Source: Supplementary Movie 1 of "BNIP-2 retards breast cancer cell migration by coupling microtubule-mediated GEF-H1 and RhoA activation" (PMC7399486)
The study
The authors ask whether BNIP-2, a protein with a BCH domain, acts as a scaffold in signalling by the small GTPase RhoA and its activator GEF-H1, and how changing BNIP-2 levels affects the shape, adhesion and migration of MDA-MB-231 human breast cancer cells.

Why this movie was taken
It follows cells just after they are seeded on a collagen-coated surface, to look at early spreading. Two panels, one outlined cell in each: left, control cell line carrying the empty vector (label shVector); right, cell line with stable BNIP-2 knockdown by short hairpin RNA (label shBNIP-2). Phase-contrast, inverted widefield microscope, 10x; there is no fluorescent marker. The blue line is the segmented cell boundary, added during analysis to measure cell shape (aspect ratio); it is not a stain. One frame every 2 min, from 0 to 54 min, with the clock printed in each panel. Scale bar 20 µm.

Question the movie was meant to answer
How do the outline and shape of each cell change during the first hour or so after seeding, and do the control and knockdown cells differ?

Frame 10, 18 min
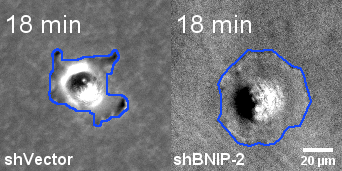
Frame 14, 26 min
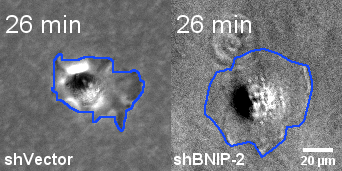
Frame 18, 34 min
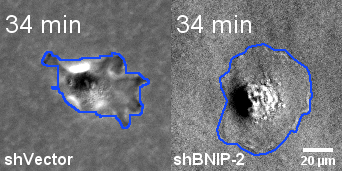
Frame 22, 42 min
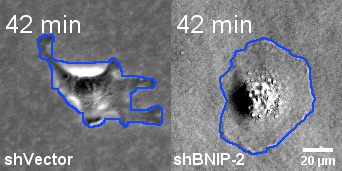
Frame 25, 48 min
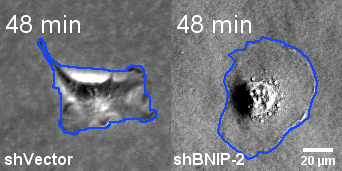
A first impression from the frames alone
The control cell's active side collapses about every 10–12 min. Seen: sheet between neighbouring tips on this side is filled at 14, 24–26, 34–36 and 44–48 min. The outline shows it cleared to narrow arms at 16, 28, 38 and 50 min, so successive collapses are 12, 10 and 12 min apart. The exact gap shifts between cycles, but the side does not. The notes describe each fill and collapse without noting the regularity, and the knockdown cell shows no comparable fill-and-clear cycle. Inference: this could be a relaxation oscillator in which spreading raises membrane tension or releases GEF-H1 to trigger RhoA contraction, followed by recovery. The period is long compared with ordinary edge cycles of tens of seconds to a few minutes. If BNIP-2 supports RhoA activation, its loss could abolish the cycle. Four collapses in one cell may still be chance, and some very thin sheet may remain outside the outline.

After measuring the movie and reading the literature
Gaps between cell arms reopen; rhythm unproven
In one control cell the sheet between neighbouring arms drew back four times in 54 minutes, but in shifting places and usually while at least one arm beside it advanced, so four events cannot show a 10–12 minute clock.

What could not be tested comes first: there is one control cell, one frame per 2 min, and no marker for RhoA, GEF-H1, myosin or tension. Any cause is inference.

A control cell settling on collagen pushes out dark-tipped arms, mostly to the right, with thin sheet between them. The first reader saw the sheet clear every 10–12 min and proposed a RhoA oscillator needing BNIP-2.

The clearings are real in 4 of 4 events. Concavity of the active side rises at 14–16, 26–28, 36–42 and 46–54 min, and the floor of the main gap draws back each time, by about 6–16 px. Raw crops agree. But they are not simple collapses of a front. In the first three events only 52–55% of the new gap had been cell; the rest appeared because arms moved outward. At least one flanking arm advanced in all four events, both in two. Active-side area rose in two events and fell in two. Whole-cell area fell in three of four, by 3–7%, which speaks for genuine withdrawal. The main gap shifts in two of three transitions; the last two share an angle. The outline squares the gaps off.

The rhythm is not established. Onsets are 10–12 min apart, peaks 10, 14 and at least 12, troughs 8, 14 and 10. East concavity has a nominally significant 12 min peak, but the measure was chosen after the pattern was noticed; area and pixel loss have none. Re-segmentation was significant in 2 of 8 settings, at different lags. Noise gives three such similar intervals one time in six. The last gap never refills.

The one knockdown cell shows no fill-and-clear. It spreads as a disc without arms, so this restates the paper's result that it fails to polarise; its outline may also have been drawn differently (inference).

Fig. 2 shows these cells at four times and averages aspect ratio; the control mean has small dips near 28–30 and 46 min, within error and not 10–12 min apart. Fig. 7 and the supplement do not address it.

The nearest paper opened describes lamellipodia forming and collapsing in cycles of about 10 min, so the period would not be unusual. New here is only four local gaps in one cell.

Verdict: irregular competition between arms in this cell, about 65%; a known excitable lamellipodium cycle, about 22%; the BNIP-2-dependent oscillator, about 4%.

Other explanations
1. Excitable or myosin-tuned lamellipodium cycle of about 10–12 min, as described for epithelial cells. For: timescale, floor retreat in 4 of 4, 12 min concavity peak. Against: no period in area or loss, shifting site, last gap not refilled. About 22%.
2. BNIP-2-dependent GEF-H1/RhoA relaxation oscillator (first reader). For: no cycle in 1 of 1 knockdown cell; the paper shows lower RhoA activity on depletion. Against: no activity readout; a knockdown disc without separate arms cannot show gaps between arms; one cell per condition. About 4%.
3. Mainly segmentation artefact. For: stepped outline; gap timing depends on closing kernel; knockdown outline may be manual (Methods allow this for low contrast; inference). Against: raw crops show retreat and refilling. About 6% as main cause. Remaining 3%: something else.

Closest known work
Nearest: PMC3914813 (opened), Formation of Transient Lamellipodia. Whole lamellipodia form and collapse in cycles of about 10 min (citing Burnette et al.), with simulated period about 12 min, 18 when contraction is reduced; random nucleation suffices. Same: form-and-collapse on the 10 min scale. Differs: epithelial cells and a model; here local gaps between arms, no established period. Left as new: only a description of four such gaps in one spreading MDA-MB-231 cell.
PMC7380942 (opened): same cell line; leading-edge RhoA bursts about each minute, 1–2 per 10 min at the rear, movement cycle about 45 min. No 10–12 min sheet cycle in passages read.
PMC4167701 (opened): lamellipodia beside filopodia of spreading fibroblasts, about 38 s out and 28 s back, blocked by MLCK inhibition. Similar geometry, much faster.
PMC7710677 (opened): GEF-H1 level sets Rho pulse dynamics in U2OS; central cortex, minutes.
PMC11966648 (abstract only): Rho-GEF-H1-myosin model with oscillations.

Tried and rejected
Strict arm-advance reading (no real collapse): rejected, floor retreats in 4 of 4 and whole-cell area falls in 3 of 4. Periodicity in pixel loss, area, east area: none. Knockdown concavity: no peak. Raw-texture segmentation at eight settings: 2 of 8 significant, at different lags (12 and 6 min), and it drops thin arms. Movie S2: first mask captured the whole field and was discarded; the corrected one shows slow area loss and no 10–12 min peak.

